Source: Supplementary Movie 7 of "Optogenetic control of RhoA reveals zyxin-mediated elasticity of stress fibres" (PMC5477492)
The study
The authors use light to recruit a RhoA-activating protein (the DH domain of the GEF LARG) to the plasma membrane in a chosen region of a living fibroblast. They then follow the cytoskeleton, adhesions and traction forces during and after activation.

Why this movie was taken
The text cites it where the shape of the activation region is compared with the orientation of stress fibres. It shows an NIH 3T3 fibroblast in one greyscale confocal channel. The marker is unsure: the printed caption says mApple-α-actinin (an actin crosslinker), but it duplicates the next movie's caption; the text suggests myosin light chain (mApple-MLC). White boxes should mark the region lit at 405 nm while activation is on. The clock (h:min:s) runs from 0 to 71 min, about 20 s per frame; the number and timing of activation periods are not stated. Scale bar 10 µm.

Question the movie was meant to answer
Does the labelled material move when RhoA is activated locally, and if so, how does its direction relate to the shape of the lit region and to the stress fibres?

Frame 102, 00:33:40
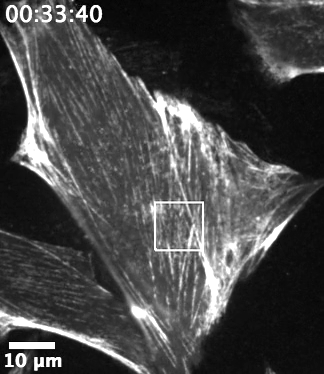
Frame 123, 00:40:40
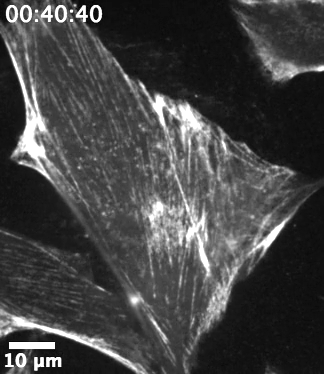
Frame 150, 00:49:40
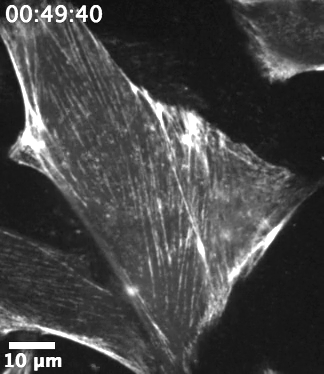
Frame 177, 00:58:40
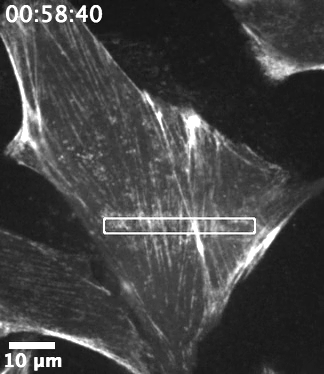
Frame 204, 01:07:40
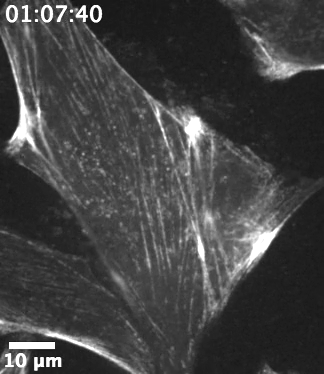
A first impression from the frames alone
Off-target node moves along the margin in two steps that match the second and third activations, pauses between them, and does not recoil. Seen in frames: a streaky bright mass on this margin condenses into a round node by about frames 80-98. It then travels along the marginal bundle away from the lower corner. It is nearly still in frames 80-104, moves roughly 4-5 µm in frames 104-140, is nearly still in frames 140-171, and moves roughly 3-4 µm in frames 171-201 (estimated by eye from the close-ups). Both moves start several minutes after light-on and continue after light-off, and neither reverses, whereas dashes on the lit fibres slide partly back. As it moves, the node dims and blurs. Inference: the node may be a detached or weakly anchored end that ratchets toward higher tension, so the marginal bundle would record each pulse irreversibly. The notes do not mention it. It could instead belong to an overlapping edge of the neighbour or be drifting out of focus.

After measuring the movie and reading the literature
Bright edge clump shifts in two unreversed steps
In one cell, a bright clump on an unlit edge moved about 4 µm along its fibre bundle around two of three light pulses and did not slide back, but the timing could be chance and the parent study already reports pieces of fibre that fail to return.

The two-step motion is real, but it is one node in one cell, with steps in two of three pulses. The test of light dependence did not reach significance: shifting the light schedule gives p = 0.43 with no lag and 0.08 at the best of six lags. Anchorage, GEF-free cells and longer pulse trains cannot be tested from this material.

What is seen: once no longer a saturated mass (about frame 104), the node travels along the marginal bundle about 4.4 µm around the second pulse, pauses with under 5% back-slip, and travels about 3.6 µm more around the third without returning. Boxes are on in frames 93-122 and 154-183. Half of each move is done by about light-off and 90% within 3-4 min after it. The neighbouring cell's body hardly moves, so this is not stage drift.

Four measurements go against a pulse-recording ratchet. The first pulse gives no inward step, and the mass was already changing before any light. A second bright end moved 7 µm around pulse two without recoil, barely moved in pulse three, then slid back 2 µm. A dash under the square also kept moving for 4 min after light-off before recoiling by half, so the late movement is ordinary. And streaks trailing the node on its inner side creep inward too, even in the dark, so the node is not simply a free end leaving its bundle behind, although a gap opens behind it at first.

The best account is therefore modest: a dense piece of the marginal bundle is carried inward, probably faster when tension is raised, and does not spring back. Whether its anchor yielded is untested. Spontaneous corner retraction, with two accelerations happening near pulses, is a serious rival. The node's late fading exceeds that of the neighbour and the target's body, but focus may contribute.

The other movies do not settle it: none of five shows such a node in sampled frames, and only one has repeated pulses. Of two marginal masses tracked elsewhere, one partly slipped back and the other moved in the dark too.

The paper does not discuss this node, and no figure opened shows this cell. It does report the kind: puncta with "little to no reversal" beside those that recoil, and adhesion failure under too much activation. PMC11217342 shows contractility-driven inward sliding of adhesions. What remains new is a single example of retained displacement adding up over two pulses off target. A paxillin-marked repeat with many pulses would decide.

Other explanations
1. Spontaneous corner retraction or inward flow, with two accelerations near pulses by chance. For: n = 2, timing not significant, mass changes before light, trailing streaks creep in the dark, Supp. Movie 11 mass moves in the dark. Against: both accelerations begin during light and slow after it, with a clear dark pause in the node itself. About 0.35. 
2. Node belongs to the neighbouring cell. For: it lies at the contact; no marker separates the cells. Against: it moves 37 px along the target's bundle while the neighbour's body stays within 0.5 px. About 0.05. 
3. Drift, focus or display artefact as the source of the displacement. Drift excluded; focus may add to the late fading. About 0.03. 
4. A rule-like ratchet recording every pulse. Contradicted by pulse 1 and by the second bright end. About 0.05, a sub-case of the light-driven reading.

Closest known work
Nearest: PMC5477492 (opened): same system, non-reversing puncta and adhesion failure after local RhoA activation. Left as new: one marginal, off-target node whose two displacements add up across pulses while a lit fibre in the same cell recoils; one case. 
PMC11217342 (opened, passages): optogenetic KANK1 raises local Rho/ROCK contractility and focal adhesions slide inward and disassemble. Same: contractility pulls an end structure inward as it fades. Differs: imaged adhesions, other trigger, no repeated pulses in the passages read. 
PMC5309899 (opened, passages): optogenetic RhoA in MDCK cells gives reversible, repeatable traction with modest attenuation. Differs: reversibility, no marginal node. 
PMC8061695 (abstract only): review of ratchets and irreversible shape change in epithelia; analogy only.

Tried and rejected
Node tracking before frame 104: saturated, only the mass edge usable. Flow maps: too noisy. Lag scan: best r = 0.79, p = 0.08 after choosing among six lags, not claimed. Correlation tracking of trailing streaks: accumulated values 3.0, 9.4 and 8.6 µm at three lateral offsets; the controls recover known shifts to about 0.2 px per step, but that bias can accumulate, and window-by-window matches alias with mixed signs, so only the direction visible in kymographs is used. Single bright points in the neighbour: the tracker jumped between features, so the whole-body correlation of a check is the drift control. The upper-right neighbour migrates and was not used. A one-frame flash at frame 26 lies outside the window.

